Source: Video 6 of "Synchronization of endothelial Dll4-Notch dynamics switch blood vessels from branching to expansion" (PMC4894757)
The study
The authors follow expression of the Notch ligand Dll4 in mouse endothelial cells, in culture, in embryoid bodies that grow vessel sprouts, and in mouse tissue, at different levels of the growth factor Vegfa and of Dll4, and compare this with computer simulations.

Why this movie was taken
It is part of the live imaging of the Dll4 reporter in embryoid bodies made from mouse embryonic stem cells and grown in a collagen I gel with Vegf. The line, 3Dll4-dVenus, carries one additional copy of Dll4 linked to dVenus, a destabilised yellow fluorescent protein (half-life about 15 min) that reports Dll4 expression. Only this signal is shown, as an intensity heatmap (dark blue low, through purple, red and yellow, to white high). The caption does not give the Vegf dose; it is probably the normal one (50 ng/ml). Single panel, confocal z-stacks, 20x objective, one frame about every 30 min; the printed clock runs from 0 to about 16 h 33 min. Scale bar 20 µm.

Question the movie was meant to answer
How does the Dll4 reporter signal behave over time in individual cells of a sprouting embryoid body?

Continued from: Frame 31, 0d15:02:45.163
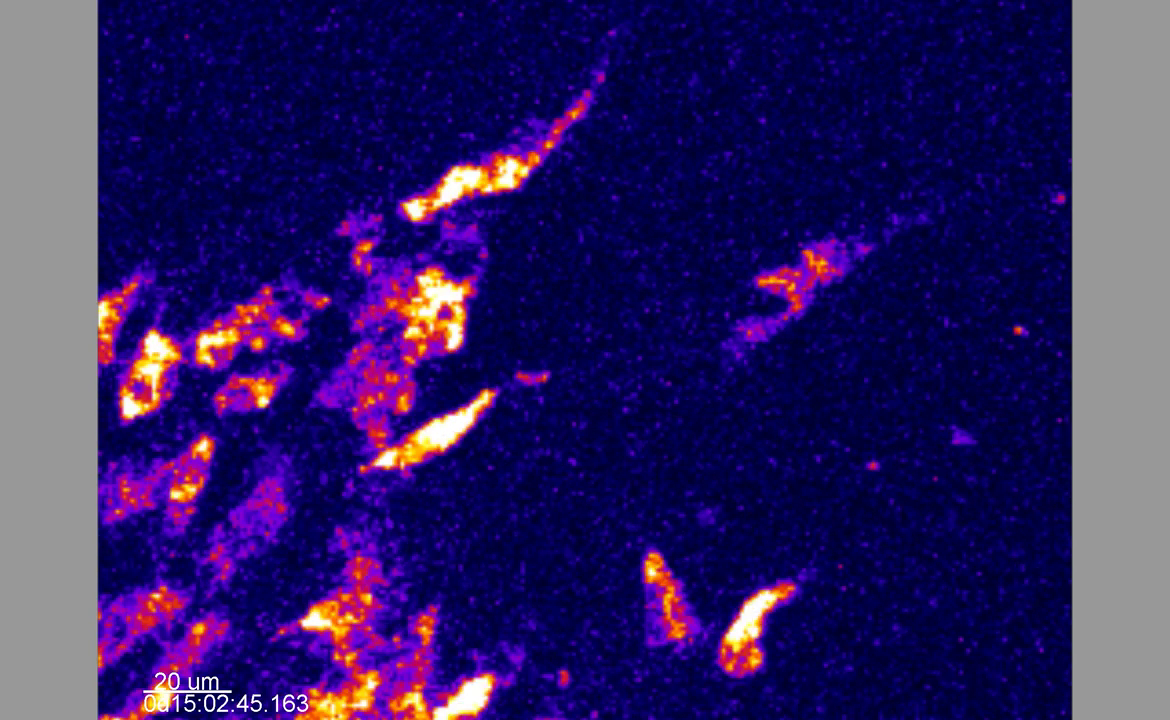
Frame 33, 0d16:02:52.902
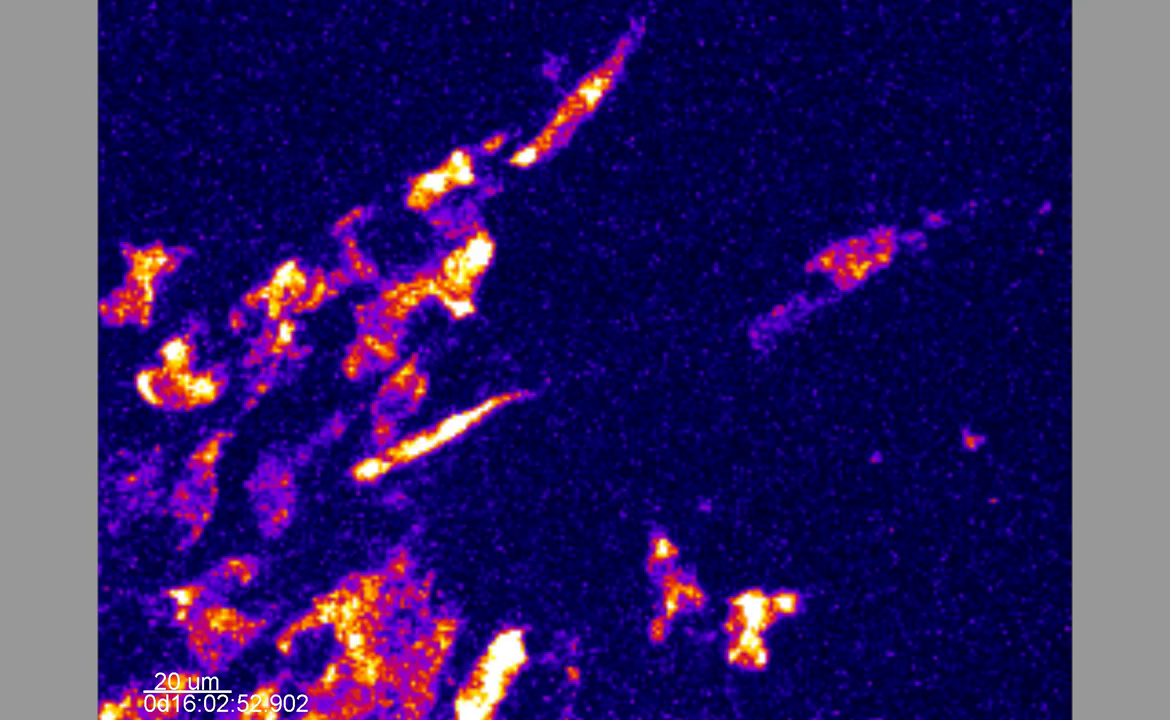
The upper cluster cell's long outline parts into two strongly labelled bodies, a compact one behind and a spindle about 40 µm long ahead. The labelled body first elongates forward, and the break appears only by 16:02, leaving a small labelled piece in between. I probably treated two cells lying end to end as one; division is possible, but no rounding precedes the split. Both bodies stay bright, so a Dll4-high cell need not have a Dll4-low partner behind it.

The narrow cell thins and lengthens from roughly 35 to nearly 50 µm after joining a small trailing piece, yet stays near the top of the scale. Stretching therefore need not lower the reporter. Beside it, the lower cluster cell regains a labelled link to the region behind.

The foremost body gains about 13 µm with Dll4 still modest, and the weak piece behind it comes apart by 15:32 before a thin link is seen again, which suits a separate follower somewhat better than a tail. The brighter lower leader withdraws its process and becomes compact and lobed, still with about twice its former partner's reporter. High Dll4 thus does not predict advance here, and the weak spindle reaches forward while staying low.

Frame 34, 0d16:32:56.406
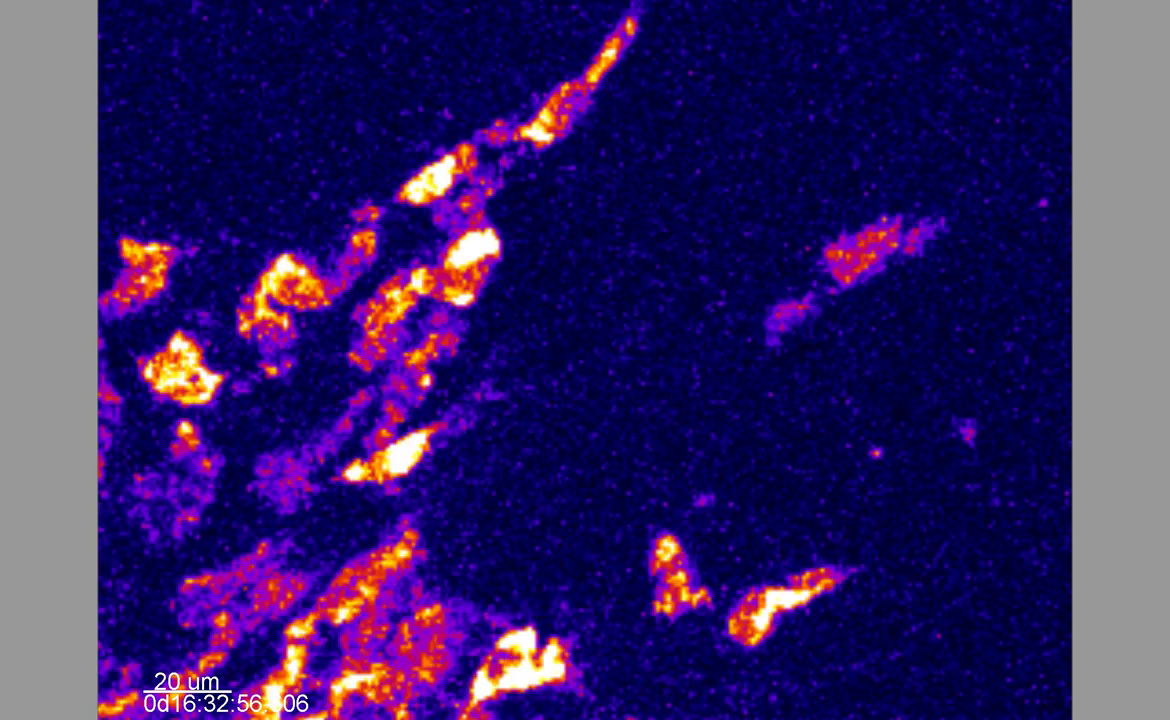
Endothelial cells are still switching between extended and compact states as the recording ends, without a common change in Dll4. The narrow cell draws its bright front back about 15-20 µm and thickens, leaving a faint forward process; its signal stays near the top of the scale, so high expression probably continues through retraction. The brighter lower leader does the reverse, opening from its lobed form into a spindle about 30 µm long, which again favours folding over division. Its weaker former partner gains about a fifth in summed signal, a possible late rise in Dll4 after separation, but it rests on one frame. The foremost body barely advances and its summed signal hardly changes, while the weak piece behind it is separate again.

Faint label now spans the gap behind the upper spindle, so the break I described at 16:02 was at most partial; whether this is one cell or two touching cells remains unresolved. The weak spindle stays low while its forward arm becomes more continuous.

Over the whole movie, individual cells kept different levels and some rose or fell over hours, even when shape is allowed for by summing the signal; depth remains a confounder. Neighbours often stayed high together and a few pairs differed, so this movie shows dynamic, uneven Dll4 expression but no settled high-low alternation.

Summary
In the usual model, Vegf raises Dll4 in endothelial cells, and Dll4 activates Notch in touching neighbours, lowering their Vegf response and Dll4. Here dVenus reports recent Dll4 expression while cells move into collagen.

At 0:00 labelled cells are few and unequal, with the strongest at the field edge. By 5:00 two cells lead, extending their fronts before freeing their rears. At 7:31 the foremost has slipped back and rounded while cells behind form narrowly linked strands. It moves on by 9:31 with about a third less summed signal, while the outer cell of the group gains Dll4. A weak follower presses against the foremost cell (11:02-12:02) with no net rise in signal, and a weak lobe, probably the follower, trails behind from about 14:02. Around 12:02 touching clustered cells stay high together, while a narrow high cell slides along a broad low one. From 13:02 contacts loosen and re-form, and the upper cluster cell reaches outward by 15:02, still strongly labelled. At 16:32 high, intermediate and low cells remain mixed. Later frames hold more labelled cells, at least partly through immigration.

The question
Partly answered. Dll4 expression is uneven and changes over hours in some cells, with no obvious common rhythm. The foremost cell shows this best: its summed signal rises by roughly 60% from 2:00 to 5:30, then falls by about 45% by 10:01, one slow rise and fall. Its bright look when rounded at 7:31 and 11:02 is compaction, and after 11:02 overlap with the follower hides its own level. The outer cell rises by about 65% from 7:01 to 10:31 instead. The narrow cell stays near the top of the scale from 12:02 to 16:32, and its broad neighbour was low when they met. Touching cells often stay high together, so no settled high-low pattern appears. Depth, scale saturation, cells entering the field, merged outlines and 30-minute sampling prevent a clear test of regular oscillation or synchrony.

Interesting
1. The foremost cell mostly has only modest Dll4 while cells behind are brighter (12:02, 15:02, 16:32), yet the brighter lower leader is very bright and advances little. Continued advance may not need high Dll4; isolation alone does not explain low Dll4. The observation is fairly sure, the cause unknown. Test: track reporter, membrane and Vegfr2 activity together, then lower Dll4 in single leaders.

2. Between 7:31 and 10:01 the foremost cell's summed signal falls by nearly 40% while the outer cell's rises by about a third. Dll4 may run on separate schedules in separate cells. The opposite changes are fairly sure; depth could alter their size. Test: add a constitutive volume marker, image faster, and compare many cell pairs with and without Notch inhibition.

3. Labelled cells repeatedly lose and regain contacts, and the narrow cell changes neighbours between 12:02 and 14:02. The lower pair parts after 13:02 yet keeps a roughly two-to-one difference to 16:02. Brief contacts might end before Notch feedback settles a pair, while an existing difference might outlast contact. The exchange is moderately sure, since unlabelled bridges are possible; the consequence is a guess. Test: relate contact duration, using a junction marker, to later Dll4 differences.

